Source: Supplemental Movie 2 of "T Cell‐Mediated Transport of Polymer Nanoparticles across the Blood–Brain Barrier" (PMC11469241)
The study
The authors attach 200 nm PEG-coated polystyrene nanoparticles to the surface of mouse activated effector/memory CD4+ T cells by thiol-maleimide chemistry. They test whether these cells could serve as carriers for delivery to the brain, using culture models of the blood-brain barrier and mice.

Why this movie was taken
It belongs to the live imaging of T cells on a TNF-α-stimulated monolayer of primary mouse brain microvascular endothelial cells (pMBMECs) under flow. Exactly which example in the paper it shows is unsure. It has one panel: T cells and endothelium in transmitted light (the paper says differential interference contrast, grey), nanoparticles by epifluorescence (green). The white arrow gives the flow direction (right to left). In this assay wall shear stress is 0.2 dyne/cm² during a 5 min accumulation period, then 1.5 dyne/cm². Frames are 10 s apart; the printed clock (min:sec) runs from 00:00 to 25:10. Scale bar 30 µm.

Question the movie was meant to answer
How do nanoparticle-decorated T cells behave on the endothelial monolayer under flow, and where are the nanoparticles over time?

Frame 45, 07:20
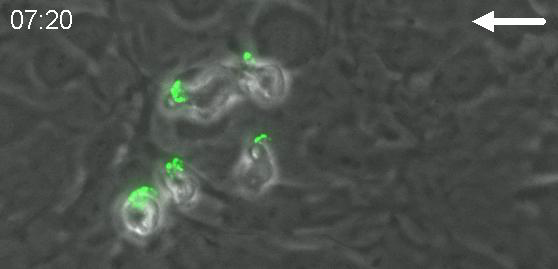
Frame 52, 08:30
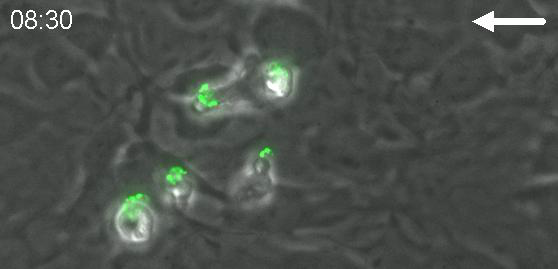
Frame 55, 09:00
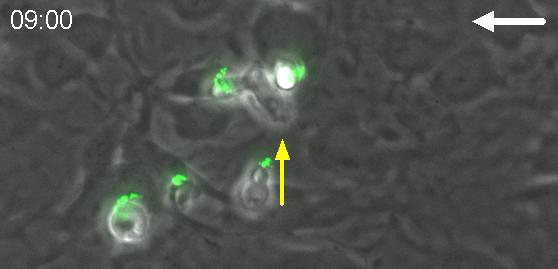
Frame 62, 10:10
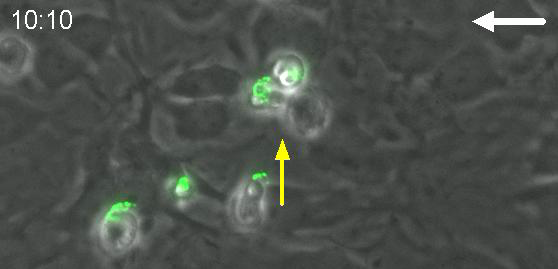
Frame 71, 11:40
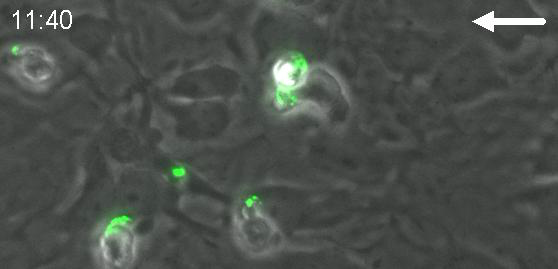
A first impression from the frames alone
The T cell's visible nanoparticle area grows after contact with another cell and stays larger after it spreads again. Seen: until about 07:50 the uppermost T cell carries one small rear cluster, roughly 3 µm across. By 08:30, after the arrow-marked cell's front reaches it, a hazy patch covers much of the body. After it spreads again (20:50-23:10) its nanoparticles form a curved band that still looks larger than the original cluster, so rounding alone may not explain the change. From about 11:30 to 12:50 its signal also adjoins the arrow-marked cell's loaded rear. Inference: (a) a saturated cluster opened up, so the same cargo covers more area, (b) particles hidden by focus or cell orientation came into view, or (c) particles passed between T cells. Option (c) cannot explain the first increase, because the donor's loaded rear was then more than 20 µm away, but rear contact after 11:30 could add to it. Contact-dependent exchange would matter for a carrier cell.

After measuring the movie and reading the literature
Nanoparticle patch widens temporarily; no transfer shown
When one crawling T cell rounds up as a neighbour pushes past, its glowing nanoparticle patch looks several times larger, but it swells and shrinks repeatedly, also with the neighbour far away, and ends nearly as before, so the movie gives no sign that particles passed between the cells.

The decisive tests, unsaturated fluorescence per cell and a two-label mix, cannot be run on this 8-bit merged movie. What follows concerns one cell.

The upper T cell crawls with a compact nanoparticle cluster at its rear. The reader saw this patch widen after the arrow-marked cell met it, stay wider, and wondered whether particles had passed between cells.

The widening is real. Area goes from about 170-183 px to a median of 497 px at frames 71-78, and the summed display signal from about 13,000 to 39,500. Meanwhile the cell turns round and phase-bright and the cluster becomes a hazy cap, often out of focus.

The lasting gain is weak. After the cell spreads again the sum is 13,300-14,400, as before. Area is 0-20% larger depending on threshold and window, and the band is longer, 12.3 to 15.5 px, though not wider. This counts against a complete return, but a stationary green clump drifts by 25-30% in the same movie.

The time course argues against exchange. There are six episodes of widening, and in three of them the cells' loaded rears are 25-50 µm apart; no touching is visible in frames 91-98. The first two come with the rears still 18-26 µm apart. The arrow cell shows no loss. Patch area follows how phase-bright the cell is (rho 0.71). It also follows closeness of the arrow cell (rho -0.50), and the largest two episodes are the close ones, so contact may have helped set off the rounding; one case cannot tell.

The likely cause is a change of shape and view. A saturated compact cluster is under-counted. When the rear collapses and the cell lifts or turns, the same particles cover more pixels. A toy blur reproduces only part of the rise, so opening or turning must supply the rest. The mechanism is inferred. In Movie 8 one isolated decorated cell opens its clump while rounding; in Movie 1 a spread patch gathers on polarising. Three other opened movies carry no green.

Figure S7 uses this movie as its crawling example, and its 09:40 panel shows the upper cell's wide patch without comment. The paper reports gathering of nanoparticles at the uropod and cargo loss, and uropod proteins are known to cluster on polarisation. Spreading on rounding is the ordinary converse. Small or balanced exchange is not excluded, but nothing here calls for it.

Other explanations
1. Particle transfer from the arrow cell, about 3%. For: green rears adjoin at frames 70-78, the two largest episodes are at close range, and a 0-20% late area rise remains. Against: the first two episodes occur with the loaded rears 18-26 µm apart; no lasting sum gain and no donor loss; 3 of 6 episodes with the cells apart. Balanced swapping, or transfer below about 25%, cannot be seen.
2. Lasting slight loosening of the cluster, about 25% as an add-on. For: longer band, p<0.001 but serial frames; the arrow cell's cluster opens gradually too. Against: threshold-dependent, within the 25-30% drift of a stationary clump.
3. Defocus alone, about 15%. For: blurred cap at 66-68, 79-88. Against: textured wide patch at 91-94; toy blur falls short.
4. Contact triggers the rounding, about 35%. For: rounding begins after the arrow cell abuts. Against: n=1, delay after first contact, a rounding cell without contact in Movie 8, rounding continues long after separation.
5. Particles from flow, under 2%: would not reverse.

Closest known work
PMC11469241 (opened): same cells, same movie; nanoparticles gather at the uropod on polarisation, cargo is lost in diapedesis. Not stated: reversible spreading on rounding. PMC2808253 (opened, passages): uropod proteins are unpolarised in most resting T cells and cluster on polarisation; same logic, no nanoparticles or neighbours. From search openings only: PMC2965768 (uropod-borne viral protein at T-cell contacts), PMC8151334 and PMC2806835 (trogocytosis, mainly from antigen-presenting cells). Five searches gave no report of particle exchange between decorated T cells. What is left as new: only an unremarkable single-cell reversal of known clustering.

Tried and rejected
Lasting gain: sums equal, area +0-20% by threshold and window. Donor loss: none. Contact needed for expansion: 3 of 6 episodes without it. Defocus alone: toy blur too small. The clump as a control before frame 71: rejected, it was still moving. Automatic tracks in Movies 1 and 8: fixed window and focus drift, so only images are used. First script failed.

